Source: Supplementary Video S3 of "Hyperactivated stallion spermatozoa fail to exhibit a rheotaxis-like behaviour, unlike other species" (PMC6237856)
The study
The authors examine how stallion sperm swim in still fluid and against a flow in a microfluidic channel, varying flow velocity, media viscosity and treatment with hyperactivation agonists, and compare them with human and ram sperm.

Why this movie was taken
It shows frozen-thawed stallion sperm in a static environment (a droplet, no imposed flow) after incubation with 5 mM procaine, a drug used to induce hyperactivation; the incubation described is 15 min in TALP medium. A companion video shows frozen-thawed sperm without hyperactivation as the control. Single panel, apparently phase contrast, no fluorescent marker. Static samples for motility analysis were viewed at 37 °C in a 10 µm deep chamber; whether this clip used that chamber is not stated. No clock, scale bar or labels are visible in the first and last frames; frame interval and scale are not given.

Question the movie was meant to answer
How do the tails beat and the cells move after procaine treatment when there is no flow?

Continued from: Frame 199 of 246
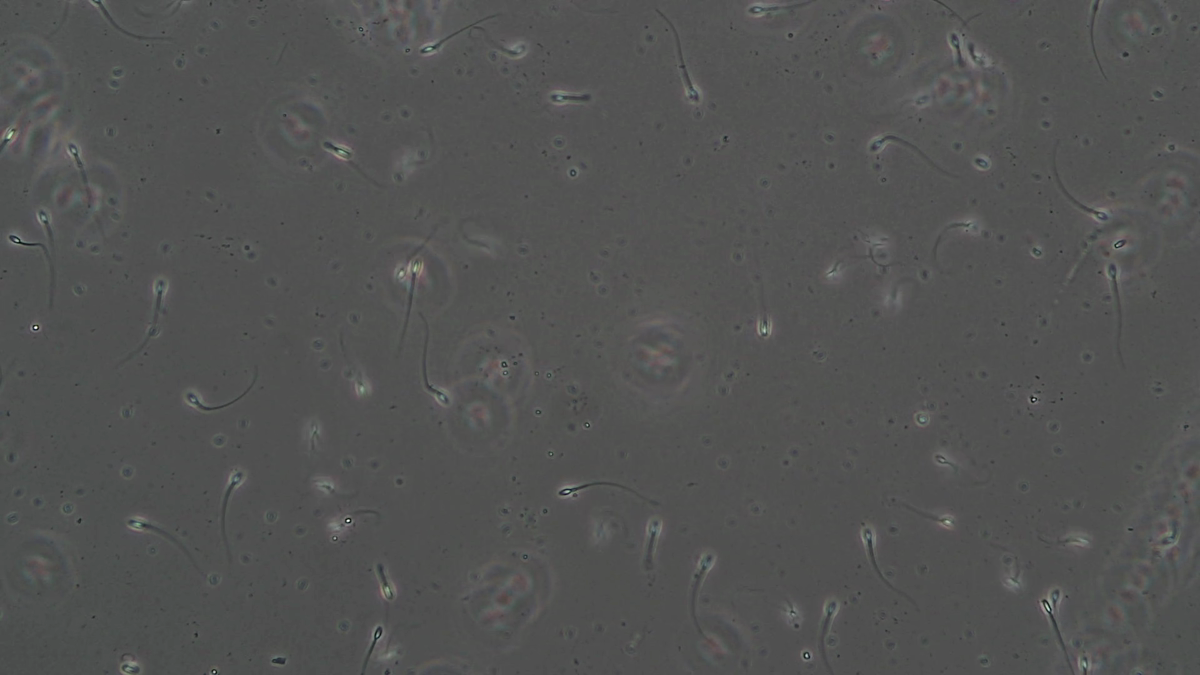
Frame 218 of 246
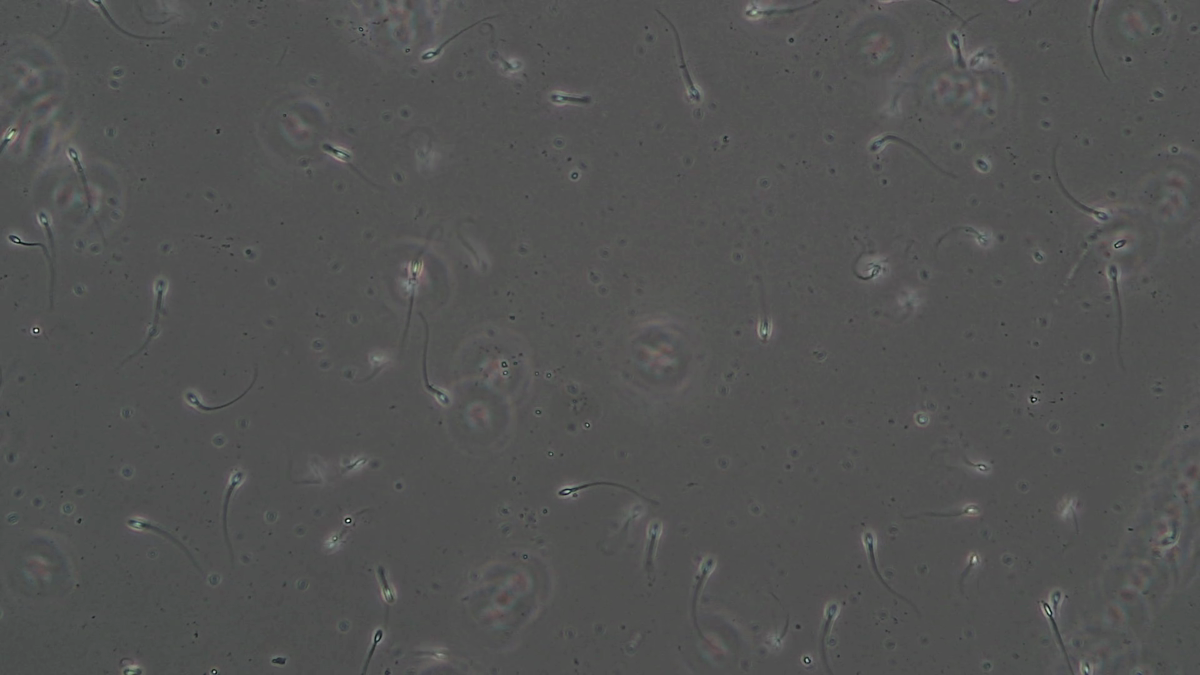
The active sperm still hold their separate turning senses, and one closes another loop. In the lower right group, the outer sperm swings from crosswise to head-up with little travel. It last pointed head-up near frame 157, so its asymmetry has lasted one more full turn. The upper inner sperm rotates nearly half a turn the opposite way, its tail passing through a hook. The lower inner one turns from head-down to head-up, its head briefly compact and dark, probably because the flattened head rolls edge-on; flagellar bending may therefore be partly three-dimensional. The lone sperm gains about two head lengths with a small turn.

Left of centre, the sperm beside the two motionless long-tailed cells swings from head-down to obliquely head-up. The slow swimmer nearby also tilts markedly, from crosswise toward head-down, as it travels one to two head lengths along its curve. In the upper right group, the slow arced sperm passes the heading it had at the start, completing a full loop in more than 200 frames, while the fastest cells take only about 25.

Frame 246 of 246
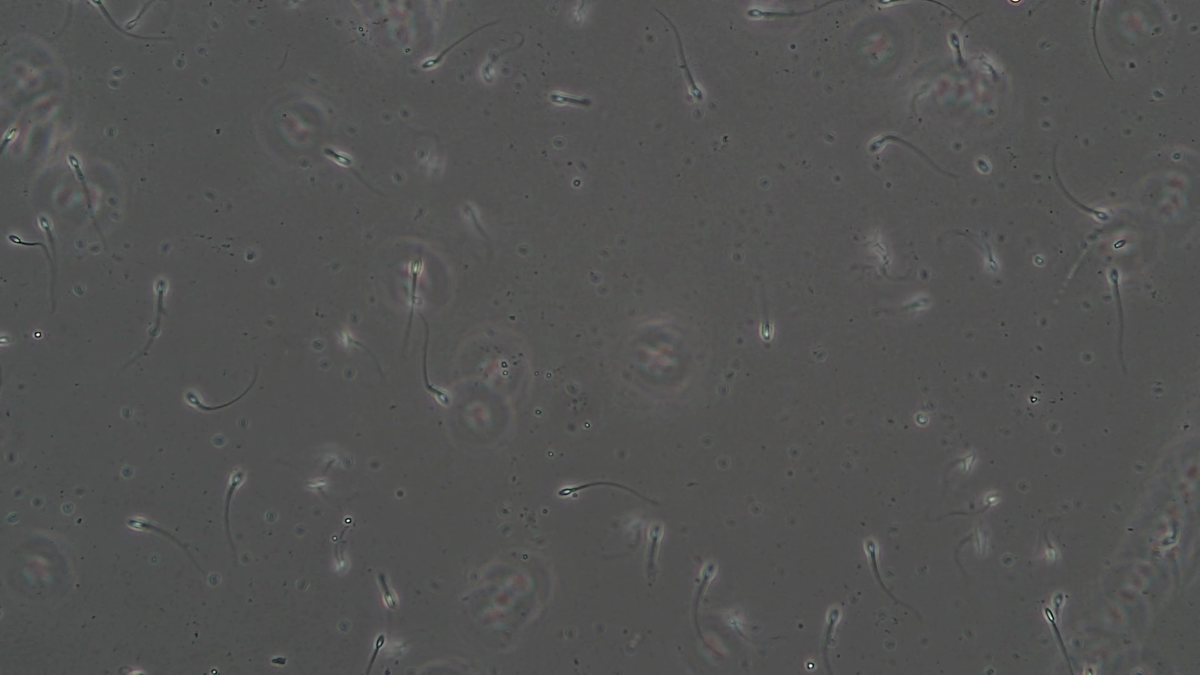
The active sperm end the clip still looping, each with its own handedness. In the lower right group, the upper inner sperm turns most of a circle, from crosswise through head-down to obliquely head-up, while the outer one rotates the opposite way through about half a turn, from head-up to head-down. The upper one swings close to the slowly advancing lone sperm beside it, whose heading changes little as it gains about two head lengths. Rotation thus still depends mainly on each cell's own flagellum.

In the upper right group, two cells tangle and part again. The slow arced sperm tilts from nearly crosswise to obliquely head-down as it starts its second loop, still in the same sense.

Overall, deep, biased bends turn flagellar work into local loops more than travel, fitting hyperactivation. Some cells circle slowly or remain weakly progressive, and many are apparently immotile. In the untreated companion clip most motile sperm instead follow long, smooth tracks, which supports an effect of procaine, although one clip of each cannot settle it. Neither calcium nor freeze-thaw damage was measured here.

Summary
Stallion sperm move by dynein-driven bending of the flagellum; a bend stronger on one side adds rotation to thrust. From the start, the population was divided. Many cells kept straight, arced or kinked tails throughout, while others were actively bending and turning by frame 11. Heads and tails cycled about every four to six frames in most active cells, a running beat on which a slower net turn was superimposed. Each well-followed cell kept one turning sense to the end. The outer lower right sperm made about four full turns one way, while its two inner neighbours made about seven and ten the other way, at rates that did not change when they overlapped. Fast cells took about 25 frames per turn, and a slow one with a permanently arced tail took more than 200. The "lone" sperm travelled steadily along a wide arc through roughly three quarters of a turn. Encounters ended in separation, so adhesion is unsupported. Some immotile cells drifted slowly together, by a few head lengths over the clip; the slow circling cells followed curved paths, in part against this drift, so they were swimming.

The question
The movie largely answers this. After procaine, without imposed flow, active tails make deep bends, hooks and wide curls, and their cells rock, rotate and loop in place with little net travel, as expected of hyperactivation. Frames 40–50 show hooking and rotation; the turning is then sustained to frame 246. The lone sperm shows that slow progression persists in some cells, and many cells appear immotile. In the untreated frozen-thawed companion clip, at a similar cell size, most motile sperm cross the field on long smooth tracks, with about three times the net displacement over 40 frames and far straighter paths (straightness about 0.97 against 0.67). Only a few circle in place. This supports crediting procaine, but it is one clip of each, and matching frame intervals were not verified. Beat frequency in hertz and speed cannot be given without scale and timing. The clip does not show how the drug acts; in pig sperm procaine is described as activating the calcium channel CatSper indirectly [PMC9019019].

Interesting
First, neighbouring sperm loop in opposite senses and keep them: of about sixteen cells followed, roughly nine turned counterclockwise and seven clockwise as viewed. In mouse sperm that do not roll, the flat face presented fixes the circling direction, while regular rolling straightens the path [PMC4354980]. Suppressed rolling could thus explain these loops. Cells at upper and lower surfaces would also look opposite. I am sure of the opposite turning, unsure of the cause. High-speed three-dimensional tracking of roll and height would test this.

Second, active cells are mostly blurred while many immotile ones stay sharp (frames 1, 105, 246). Motile sperm may occupy another layer, perhaps near a wall. Yet their heads sharpen briefly within a beat, so tilt and motion explain part of it. The focus difference is clear, the wall idea tentative. Focal stacks in chambers of different depth would test it.

Third, some inactive sperm have coiled, sharply kinked or apparently stubby tails. Osmotic or freeze-thaw injury could cause this, as could inherited defects; stubby tails may simply leave focus. I am moderately sure these are abnormal. Comparing fresh and thawed semen from the same stallions, with and without procaine, using viability staining and electron microscopy, would separate these causes.

